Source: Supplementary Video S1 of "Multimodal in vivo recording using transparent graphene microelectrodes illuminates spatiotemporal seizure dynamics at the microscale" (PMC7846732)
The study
The authors place a transparent graphene surface array (µECoG) on the exposed cortex of anaesthetised mice and record electrical activity and calcium fluorescence together during seizures induced with 4-aminopyridine (4-AP), a potassium channel blocker applied to the cortex next to the array.

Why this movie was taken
It shows the one seizure analysed in detail. Thy1-GCaMP6 mice express the calcium sensor in excitatory pyramidal neurons. Right: widefield epifluorescence normalised to the pre-drug baseline (black-grey-white-red, 0 to 400 A.U.; redder is higher). Squares mark the 4 × 4 electrodes (500 µm pitch); the blue one is the selected electrode. Left, for that electrode, top to bottom: fluorescence beneath it, LFP bandpower, spectrogram (up to 40 Hz), raw signal. The full traces are drawn from the start; a red vertical line marks current time. Imaging was at 10 Hz; the clock runs from 30 to 200 s.

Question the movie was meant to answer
How does calcium fluorescence change across the cortical surface over time around a seizure, and how does this compare with the electrical signal at one electrode?

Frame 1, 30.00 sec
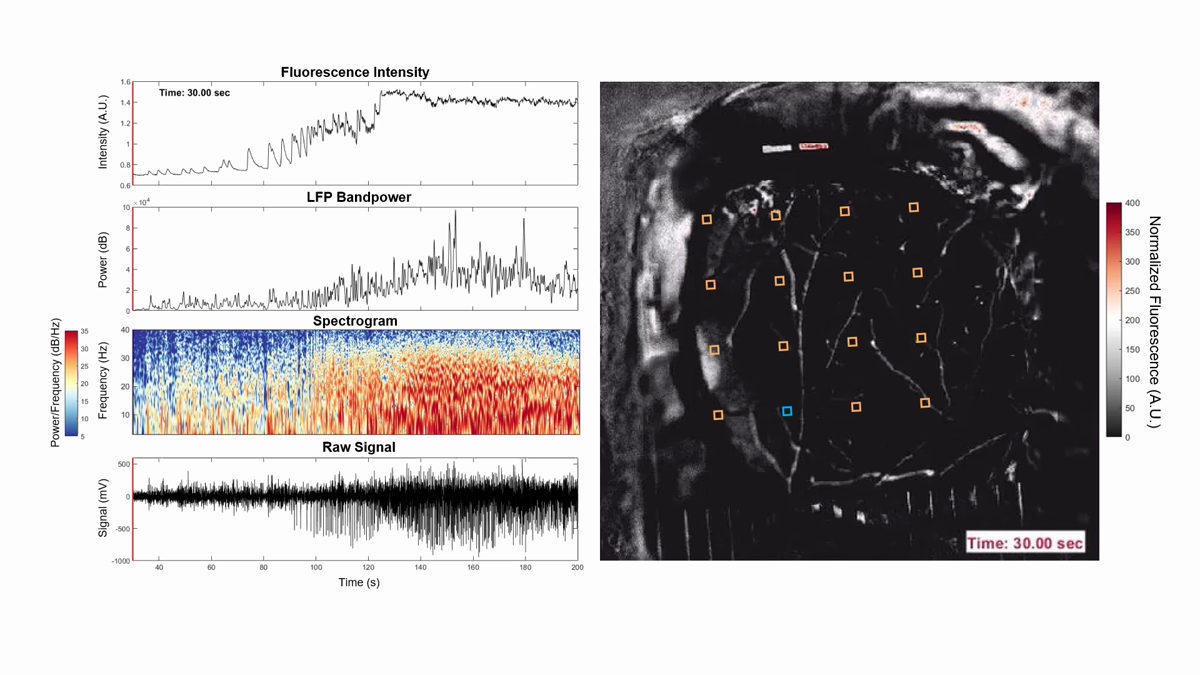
The cortical surface of an anaesthetised mouse lies beneath a transparent graphene array, with surface vessels running through the field. Excitatory pyramidal neurons carry GCaMP6, which brightens when spikes and synaptic input let calcium into the cells. Widefield light pools many cell bodies, dendrites and axons, while each electrode senses the summed synaptic and spiking currents nearby. Normally, potassium currents end each spike quickly, and interneurons, unlabelled here, limit how far excitation spreads. By blocking voltage-gated potassium channels, 4-AP is known to broaden spikes and boost transmitter release, which can drive local circuits into synchronous discharge. The experiment asks how the resulting calcium rise spreads and whether it tracks field potentials.

For now the pyramidal population is close to its pre-drug state. Cortex under nearly all electrodes stays near the bottom of the scale, including at the selected electrode, where fluorescence is about 0.7, LFP bandpower is near zero and the raw signal is small. The vessels stand out although they contain no GCaMP neurons, so their signal probably reflects changed blood absorption, calibre or position since baseline. Brighter patches beside the outermost electrode column could be early drug-driven activity or an edge effect; one frame cannot decide.

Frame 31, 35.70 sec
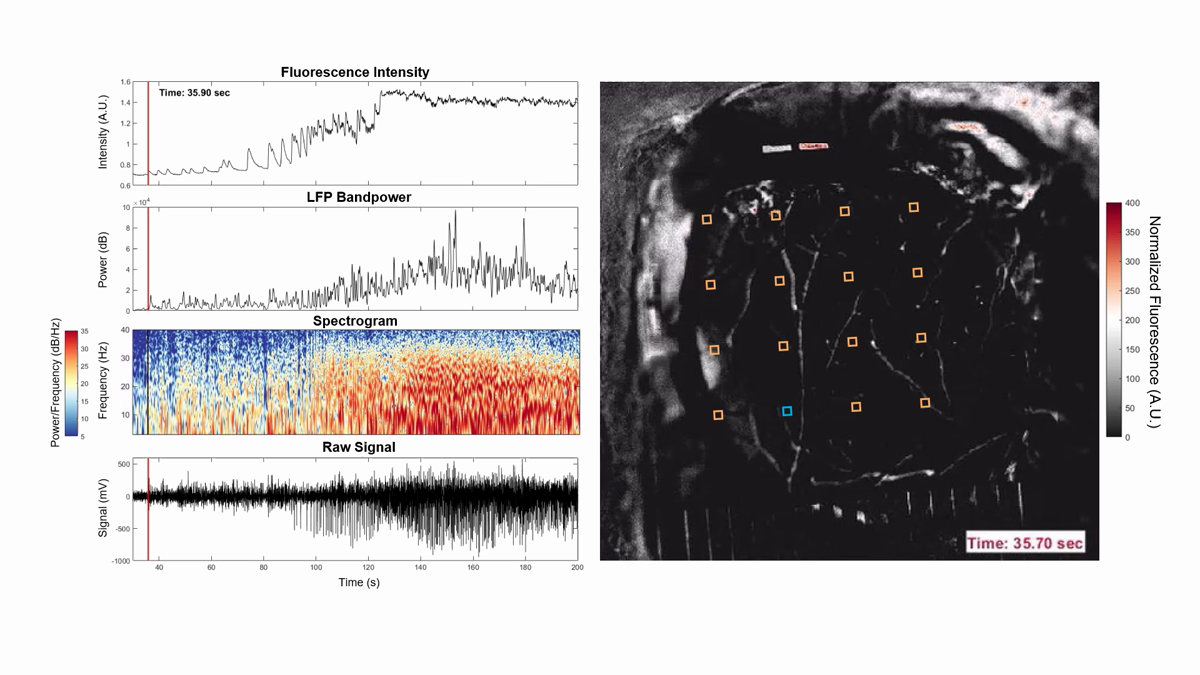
Pyramidal cells over much of the field, not only beside the outermost electrode column, are coming down from a small calcium rise. The faint glow between and below the two lower electrodes of that column dims over about two seconds, and the vessels across the array and the tissue beyond the exposed cortex dim with it. Fading over seconds fits calcium being pumped out and GCaMP6 slowly releasing it, so the interval probably opens on the tail of a widespread synchronous event. Cortex under the inner columns lies at the display floor, so its share in such an event would be hidden. The brighter patch near the second-lowest outermost electrode loses only part of its signal; early drug-driven elevation or an edge effect could explain what remains.

Fluorescence at the selected electrode stays near 0.7. As the interval ends, the field potential there makes a brief, larger deflection, with a small rise in bandpower. That suggests synchronous synaptic current, possibly an isolated interictal-like discharge. No matching brightening appears on the map yet, but the map clock lags the trace clock by 0.2 s, so their order cannot be judged here.

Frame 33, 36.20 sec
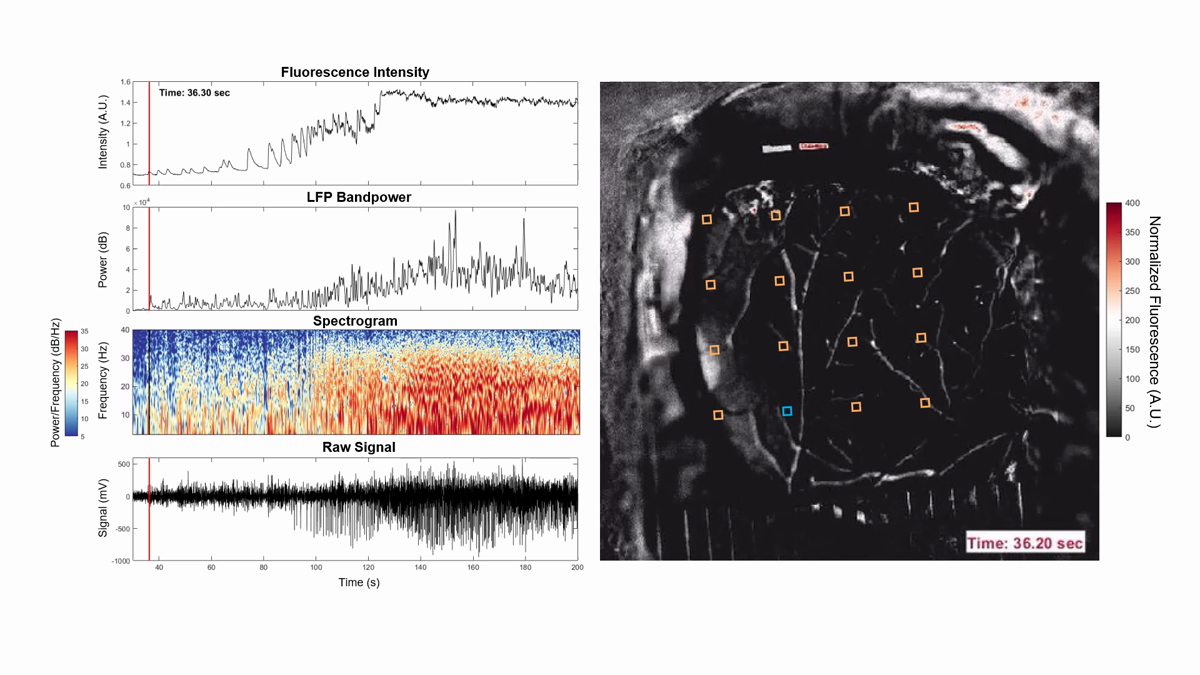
Pyramidal cells over a wide area have fired together, and the outermost electrode column is simply where the calcium rise is easiest to see. Within half a second a glow returns between the two lower electrodes of that column, extends past the lowest one, and appears faintly between the upper two. Vessels across the whole array brighten in the same step, as does tissue beyond the exposed cortex on both sides, some of it about as much as the bright outermost patch. Light scattered from that patch alone would fall off with distance, so a widespread event is more likely than a purely local burst. Anaesthetised cortex can produce such events: in rats under isoflurane, calcium bursts sweep the cortex in about 100 ms [PMC7835516]. A synchronous 4-AP-driven discharge is the other candidate.

The brightening follows the brief field-potential discharge, so the two probably belong to one event, with calcium entry and GCaMP6 kinetics delaying and smoothing the optical signal. At the selected electrode fluorescence rises only slightly from about 0.7, and the map there stays at the display floor, which would hide a small rise in the inner cortex.

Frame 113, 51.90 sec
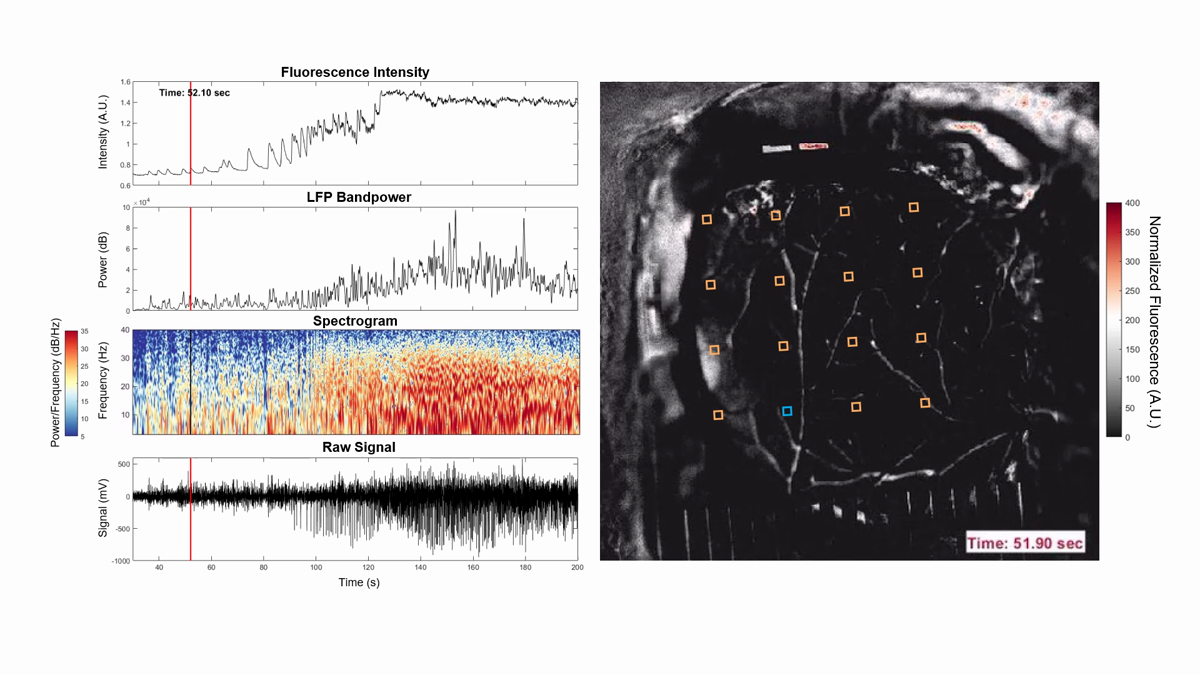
Pyramidal cells fire in brief, separate, widespread events, and the cortex recovers between them. Three more arrive, peaking near 39.7, 43.5 and 49.2 s, each rising in under a second and fading over two to three seconds; a fourth is just starting at 51.9 s. The glow beside the outermost electrode column, the vessels over the array and tissue beyond the exposed cortex rise and fall together, so a local focus has not yet separated from the general activity. Small fluorescence bumps at the selected electrode, from about 0.7 to 0.75, keep the same timing. Bandpower there shows small peaks too, more numerous than the optical bumps.

Events three to six seconds apart could be anaesthetic slow bursts, interictal-like discharges driven by 4-AP, or bursts that 4-AP enlarges. Each probably ends through transmitter depletion, calcium-activated potassium currents and inhibition; in other 4-AP preparations, GABA release is enhanced as well. Calcium returns almost to its starting level before the next event, so sustained recruitment has not begun. Most cortex under the array stays at the display floor, which limits what can be said about its share.

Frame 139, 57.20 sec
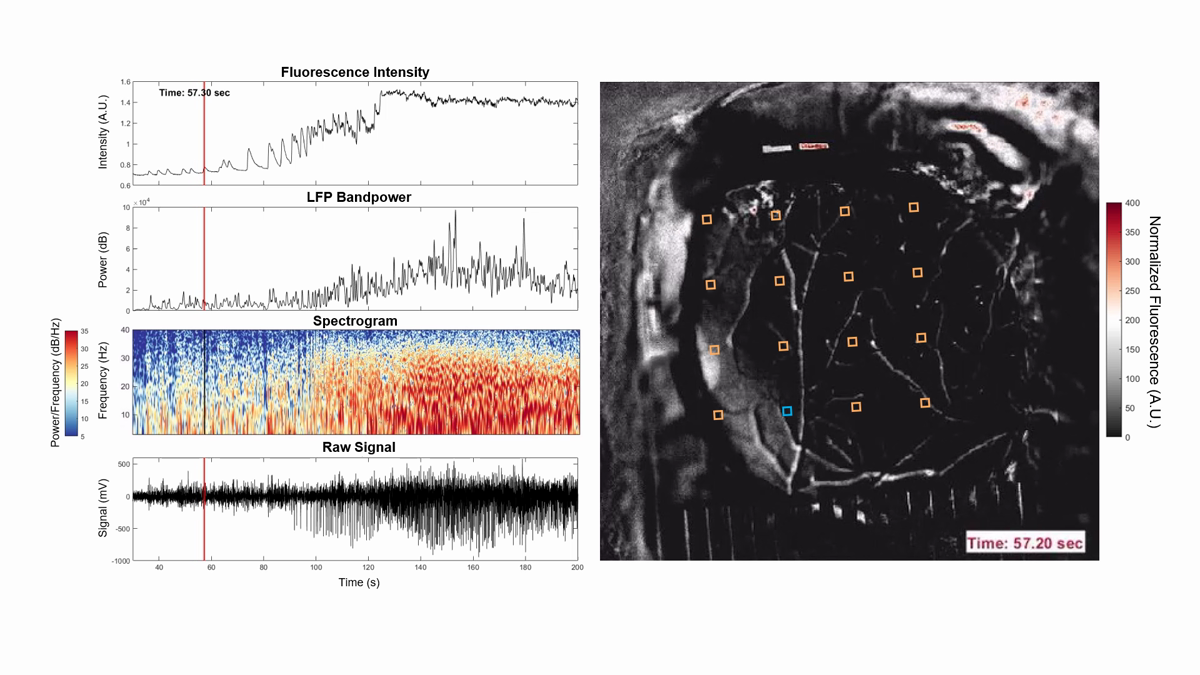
Pyramidal cells below the second-lowest outermost electrode begin to outdo the rest of the field, so a focus now stands out from the general events. Two bursts occur. The first, already starting at 51.9 s, peaks at about 52.3 s and fades nearly completely by 56.4 s. The second has risen by 57.2 s and is stronger between and below the two lower outermost electrodes, reaching the edge of the selected electrode, where fluorescence makes a small peak just under 0.8. The upper outermost column, the vessels over the inner array and the surrounding tissue brighten less than they did in the events near 43 and 49 s.

A growing local response within a smaller general one suggests that more cells around the focus now reach threshold, probably because excitation through local axons, strengthened by 4-AP, outweighs inhibition at the margin. The rise takes less than a second, but the direction of spread within it is not resolved. Bandpower shows only modest peaks, similar to earlier ones, so field power at this electrode does not scale simply with the optical response. Most of the array remains near the display floor: this is still an interictal-like event.

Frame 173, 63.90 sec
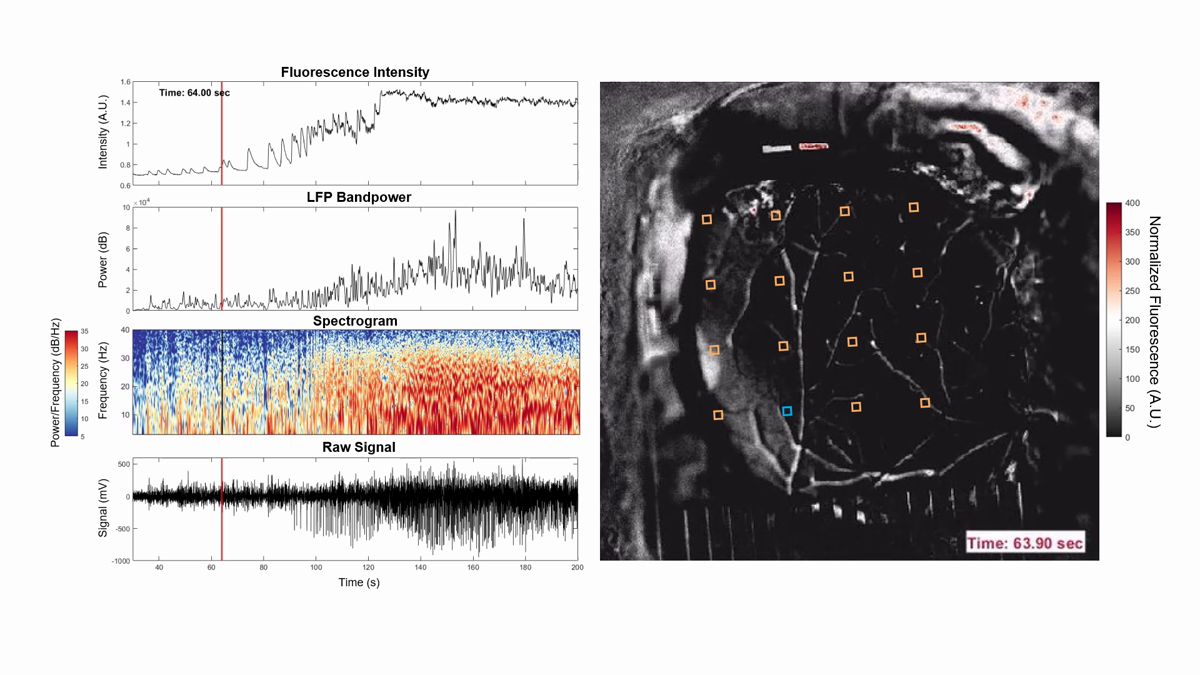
Pyramidal cells in the focus complete another cycle of recovery and burst. The glow from the last burst drops most over the first two to three seconds, then levels off, leaving a faint residue below the lowest outermost electrode until at least 62.7 s. By 63.1 s the cortex between and below the two lower electrodes has relit, again reaching the edge of the selected electrode, with a fainter rise between the upper two, and it holds that level to 63.9 s.

The recruited area is much the same as at 57.2 s, so the larger footprint was not a one-off. Its similar border suggests the same connected population firing again, with inhibition probably still limiting the surround. Fluorescence at the selected electrode is climbing past about 0.8 on the slightly later trace clock, above the previous peak, so cells there may be starting to contribute more. Bandpower stays low, as in earlier bursts, which supports the view that field power and calcium do not scale simply. The pause of nearly six seconds shows that recovery still separates bursts; the seizure is not yet sustained.

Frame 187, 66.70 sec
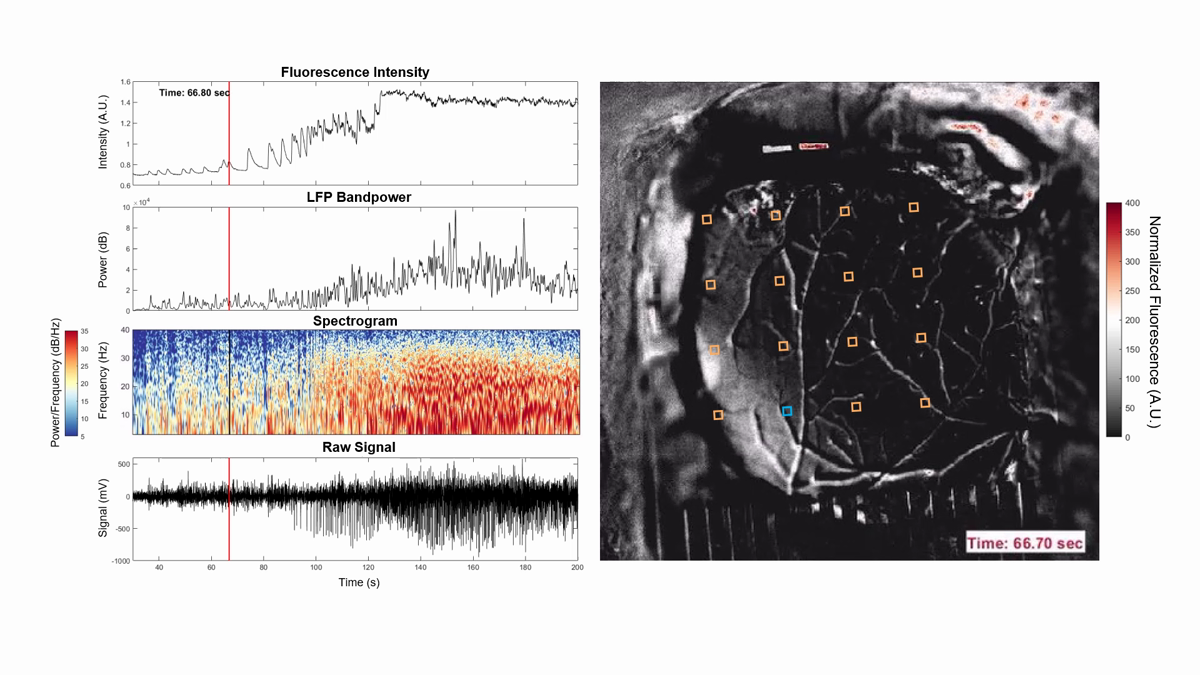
Pyramidal cells in the focus fire again before they have recovered, and each new burst recruits more of the surrounding cortex. The modest burst that had held level to 63.9 s is overtaken by a second one: by 64.7 s the calcium rise has strengthened along most of the outermost column and moved inward to cover the selected electrode, approaching the next column. The signal then falls until about 66.2 s, leaving the focus clearly above rest, and by 66.7 s much the same territory has relit.

Three bursts within four seconds, instead of one every three to six, suggest that whatever ends a burst is being overcome, perhaps as residual calcium aids transmitter release and inhibition weakens. Starting from a partly raised level may also let the second burst reach cells that the first left near threshold. Fluorescence at the selected electrode shows a double peak above 0.8, while bandpower stays low. Most cortex farther in remains near the display floor, so the discharge is still regional.

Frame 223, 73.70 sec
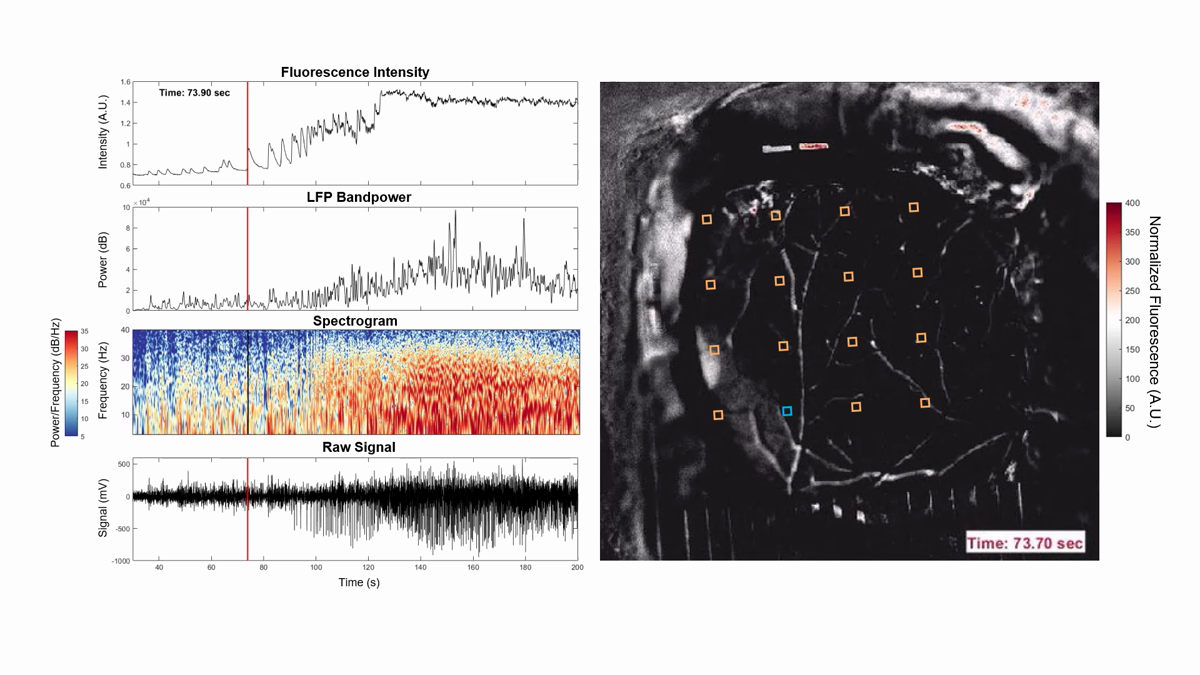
Pyramidal cells in the focus stop firing as a group, and the cortex recovers for about seven seconds. The calcium rise fades fastest over the first two to three seconds: the upper outermost column and the inner margin near the selected electrode darken first, and by 70.2 s only a faint residue persists between and below the two lower electrodes. The margin may simply reach the display floor sooner because its rise was smaller. The level then changes little, and fluorescence at the selected electrode settles near 0.75, slightly above its starting value, so calcium clearance or network quieting is probably incomplete.

After three closely spaced bursts, this long pause shows that burst-ending mechanisms still work and that the cluster was not the start of steady acceleration. By 73.7 s the map shows no clear relighting, yet the slightly later trace cursor sits on a steep rise towards about 0.95, so a larger burst is just beginning. Bandpower stays low.

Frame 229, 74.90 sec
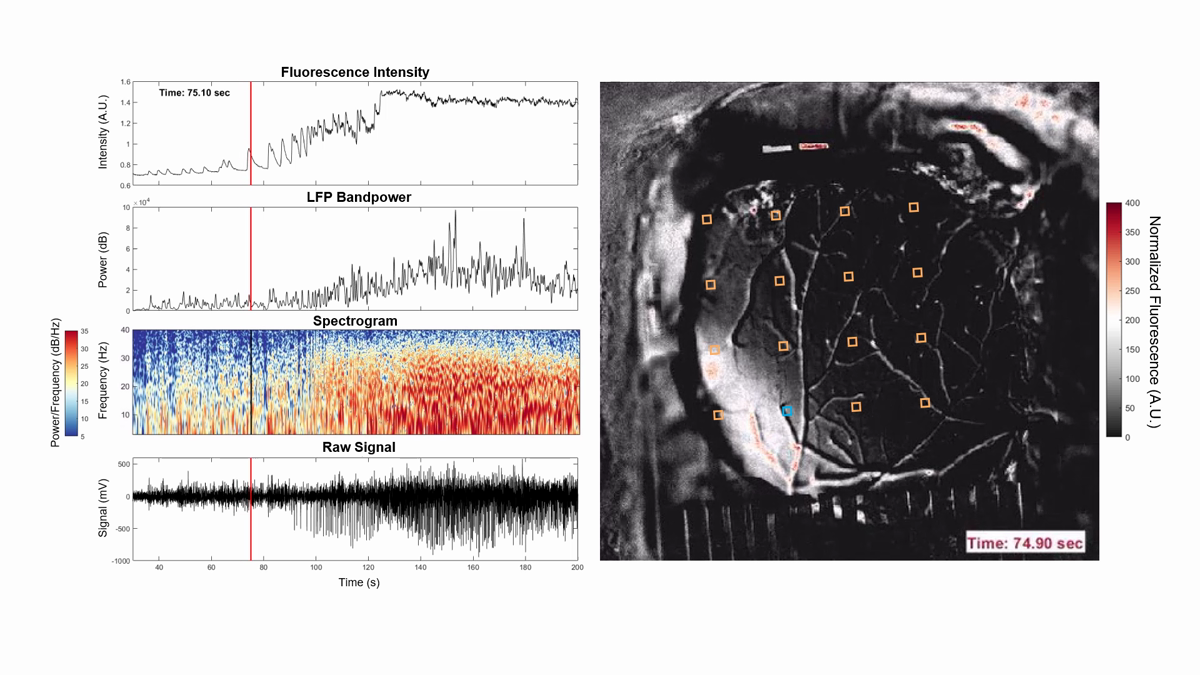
Pyramidal cells in and around the focus fire the largest burst so far, recruiting much of the cortex on that side of the array within about half a second. By 74.2 s the calcium rise is strongest from the second-lowest outermost electrode down to the selected electrode. A weaker rise fills the upper outermost column, reaches the second column and crosses the large vessel beside the selected electrode. The territory then stops growing and dims slightly by 74.9 s. Fluorescence at the selected electrode has also passed its peak of about 0.95.

The seven-second pause probably let transmitter stores refill and calcium-activated potassium currents subside, so the next discharge could recruit more cells. The graded margin suggests partial recruitment, although scattered light and passing axons would also blur it. The farther columns stay near the display floor, so surrounding inhibition or falling excitatory drive probably still limits spread. Bandpower remains low despite strong calcium here, perhaps because one brief synchronous discharge adds little sustained field power.

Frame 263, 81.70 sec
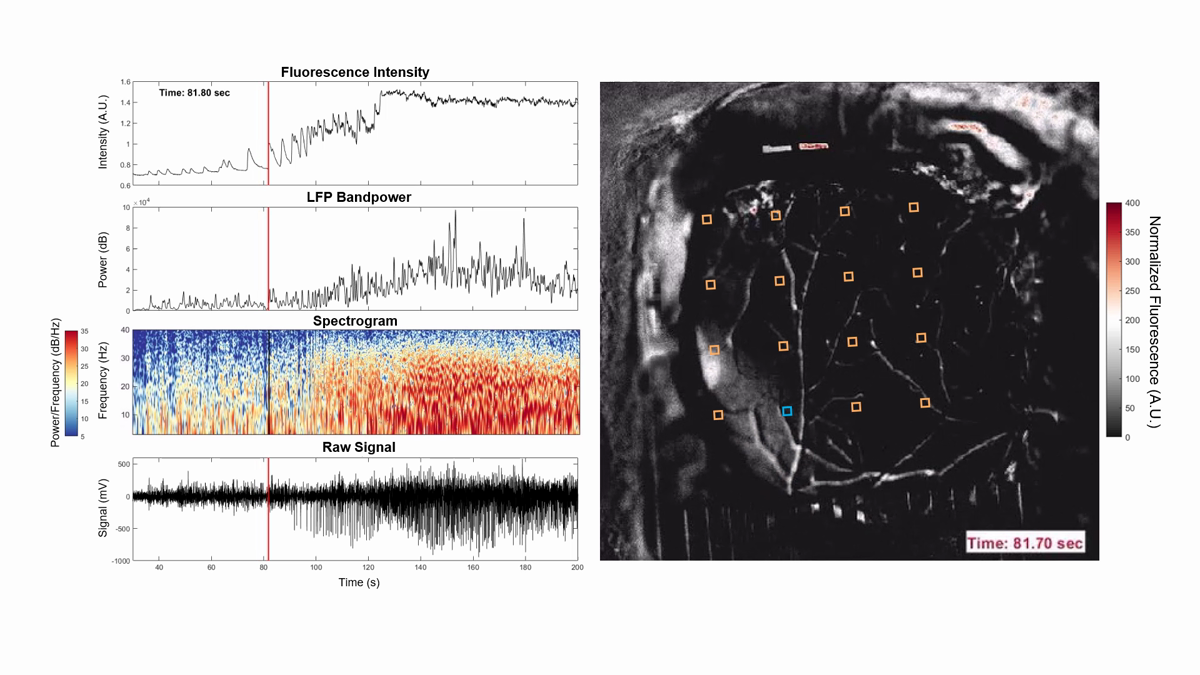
Pyramidal cells across the recruited territory recover from the large burst, but those in the focus do not return fully to rest. The calcium rise falls fastest over the first two to three seconds. The second column and upper outermost column darken nearly to the display floor, while a bright core persists just below the second-lowest outermost electrode, with a fainter skirt reaching toward the selected one. From about 78 to 81.3 s both keep fading, only more slowly: the core loses about a quarter of its remaining signal and the skirt nearly half.

This long, unbroken decay fits calcium extrusion and GCaMP6 unbinding after the burst, and needs no continued firing, although sparse unsynchronised spikes could slow it in the core. The core nevertheless remains well above the level it had before this burst, and fluorescence at the selected electrode settles slightly higher, near 0.77, so recovery between bursts is becoming less complete. At 81.7 s the map shows a first slight relighting in the core and around the selected electrode, and the trace cursor, 0.1 s ahead, meets a steep rise towards about 1.0: another burst is beginning.

